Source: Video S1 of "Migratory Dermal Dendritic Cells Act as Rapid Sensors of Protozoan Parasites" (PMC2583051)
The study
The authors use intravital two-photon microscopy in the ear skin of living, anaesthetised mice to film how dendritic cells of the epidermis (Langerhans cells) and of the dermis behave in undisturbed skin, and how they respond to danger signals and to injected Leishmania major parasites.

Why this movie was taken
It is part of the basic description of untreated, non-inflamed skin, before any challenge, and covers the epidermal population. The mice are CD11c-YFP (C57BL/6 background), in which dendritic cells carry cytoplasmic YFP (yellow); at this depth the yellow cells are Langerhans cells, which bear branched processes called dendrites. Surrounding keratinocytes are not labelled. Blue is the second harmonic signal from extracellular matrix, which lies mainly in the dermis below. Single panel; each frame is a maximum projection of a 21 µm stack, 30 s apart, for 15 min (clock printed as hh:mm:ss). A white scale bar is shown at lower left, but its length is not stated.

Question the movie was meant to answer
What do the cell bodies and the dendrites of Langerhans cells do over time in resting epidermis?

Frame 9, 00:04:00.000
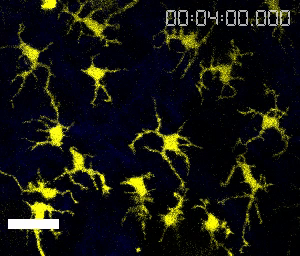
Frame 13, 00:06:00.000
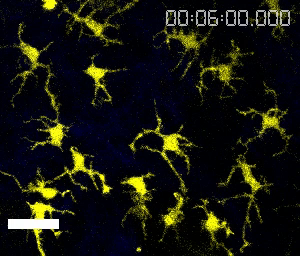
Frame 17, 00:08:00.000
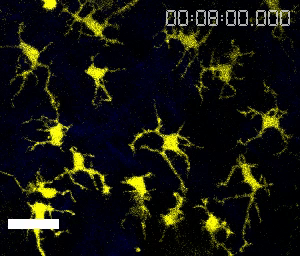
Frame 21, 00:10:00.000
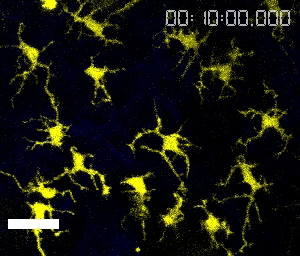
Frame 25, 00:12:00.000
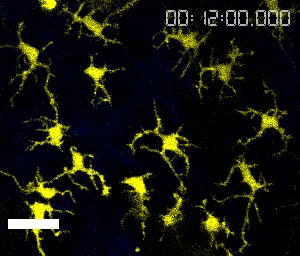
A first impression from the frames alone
Fine remodelling repeatedly yields closed or nearly closed loops within one arbor. Frames: a link appears between the compact cell's feet, an arc twig strengthens between the central cell's lower dendrites late on, and the lower-left cell gains a ring and a framed window; an upper-right cell has a loop from the start. The notes treat these as separate twigs. Inference: fine processes may preferentially bridge sister dendrites, perhaps by running along keratinocyte borders, giving a net-like arbor. Projection can make crossing branches look closed.

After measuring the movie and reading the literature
Langerhans cell branches sometimes close into apparent loops
In one 15-minute film of resting mouse skin, fine branches in 2 of 9 measured Langerhans cells grew until they appeared to meet another branch of the same cell and outline a small ring, but whether they truly touch cannot be seen in this flattened image, and other rings opened again.

The deciding test cannot be run: the movie is a 21 µm projection with z steps of 2-5 µm, so touching branches cannot be told from overlapping ones. What follows concerns apparent loops.

Langerhans cells in resting ear skin keep their bodies still while fine twigs change. The first reader saw twigs closing loops within single cells and proposed that they prefer to bridge sister dendrites. The loops are partly confirmed. Three of the four named cells carry one. New links form at three sites in two of nine measurable cells. In the compact cell a faint link fills the gap between two feet; in the central cell a twig grows from the body to a lower dendrite, strengthening from 0.03 to 0.34 against a blank level of at most 0.04. A second rung there closes and then weakens. One upper-right loop stands throughout. Drift and brightness do not explain these changes. The lower-left example fails the test, and its 'window' partly involves a neighbour.

A preference for bridging is not supported. A slit elsewhere weakens, and loop number in the field does not rise lastingly. Rotating primary branches at random gave loop numbers within the chance range in eight of nine tests. One test, at the lowest threshold in mid-movie, did exceed chance (8 against 3.7, range 0-7), and that threshold leans high in all three windows; small rotations gave no excess in six tests. The result is mixed and low in power, so a weak preference is not excluded.

There is a hint of contact: at the end, almost no signal lies 7 px beyond the sister branch at any of four sites. Against this, the standing loop had an early tail past its corner, as a crossing or side branch would give. Keratinocytes are unlabelled, so border-following is untested.

Video S2 shows one standing ring and one loop that closes beside a brief swelling, both faint by threshold count. Figure 3B has an arrow near that site, labelled only as dendrite movement. Dermal cells in S3 lack comparable arbors, although one shows a ring-like lobe.

The paper reports occasional dSEARCH but no loops that I found. The nearest outside work opened shows zebrafish Langerhans cell protrusions passing both sides of keratinocytes during migration. What remains new is small: possible tolerated self-contact in two of nine cells of one movie. Ordinary twig dynamics is the best explanation, at about 75%.

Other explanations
1. Overlap in depth without contact, for a typical loop: about 45% (a sub-question of the best explanation, not additive). For: 21 µm projection, z steps 2-5 µm; loop number mostly within chance; early tail on the standing loop. Against: no late signal 7 px beyond the sister branch at 4 of 4 sites, though a short twig could stop there anyway.
2. Twigs following keratinocyte borders: about 15% as main cause. For: zebrafish Langerhans cell protrusions pass both sides of keratinocyte obstacles. Against: holes are about 16-22 µm2, smaller than a whole keratinocyte (established knowledge). Untested: keratinocytes unlabelled.
3. Preferential bridging or fusion of sister dendrites: about 7%. For: 2 of 3 new links last to the end; 1 of 9 full-rotation tests shows an excess. Against: the other 8 do not, nor do the 6 small-rotation tests; loops also weaken.
4. Rings as uptake cups: about 5% in S1. For: in S2 a round swelling of about 3 µm appears beside a loop in about frames 16-27. Against: no cargo seen in S1.
5. Noise, drift or focus: below 5% for a, b and d; about 15% for c; about 40% for e.

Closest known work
PMC2583051 (source; opened): nearest. Same movie; occasional extension and retraction. Left as new: 3 newly closed apparent loops in 2 of 9 cells, unreported.
PMC12516128 (opened at passages): zebrafish Langerhans cells with dynamic dendrites whose protrusions pass both sides of keratinocyte obstacles during wound migration. Similar geometry; differs in being migration, with no sister-branch contact in resting skin.
PMC9555864 (opened at passages): human Langerhans cell dendrite length and Sholl analysis, orderly spacing; no loop result in the passages read.
PMC10110399 (opened at passages): zebrafish Langerhans cells engulf axon debris; relevant to the uptake rival; no resting loops in the passages read.
PMC5799717 and PMC12154774 (opened at passages): dendrites and activation; no loops in the passages read.
PMC2959082 (search hit only): neuronal self-avoidance.
The original dSEARCH paper and Park et al. 2021 were not opened (cited in the papers read). Ten title-and-abstract searches found no loop counts in Langerhans cells; this does not prove absence.

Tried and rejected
Bottleneck path for the upper central twig: ran through the cell body (flat at 43-64). Fixed-threshold loop counts: depend on threshold. First chance test used one threshold; repeating it at two more thresholds and with small rotations gave a mixed result, including one excess. It carries within-branch loops into both arms, cannot restrict to true 3D overlap, and branch splitting is coarse. Straight-line overshoot samples partly miss the curved links and the host branch shifts, so the test is weak. A control meant to be open was not. A check failed on an import.

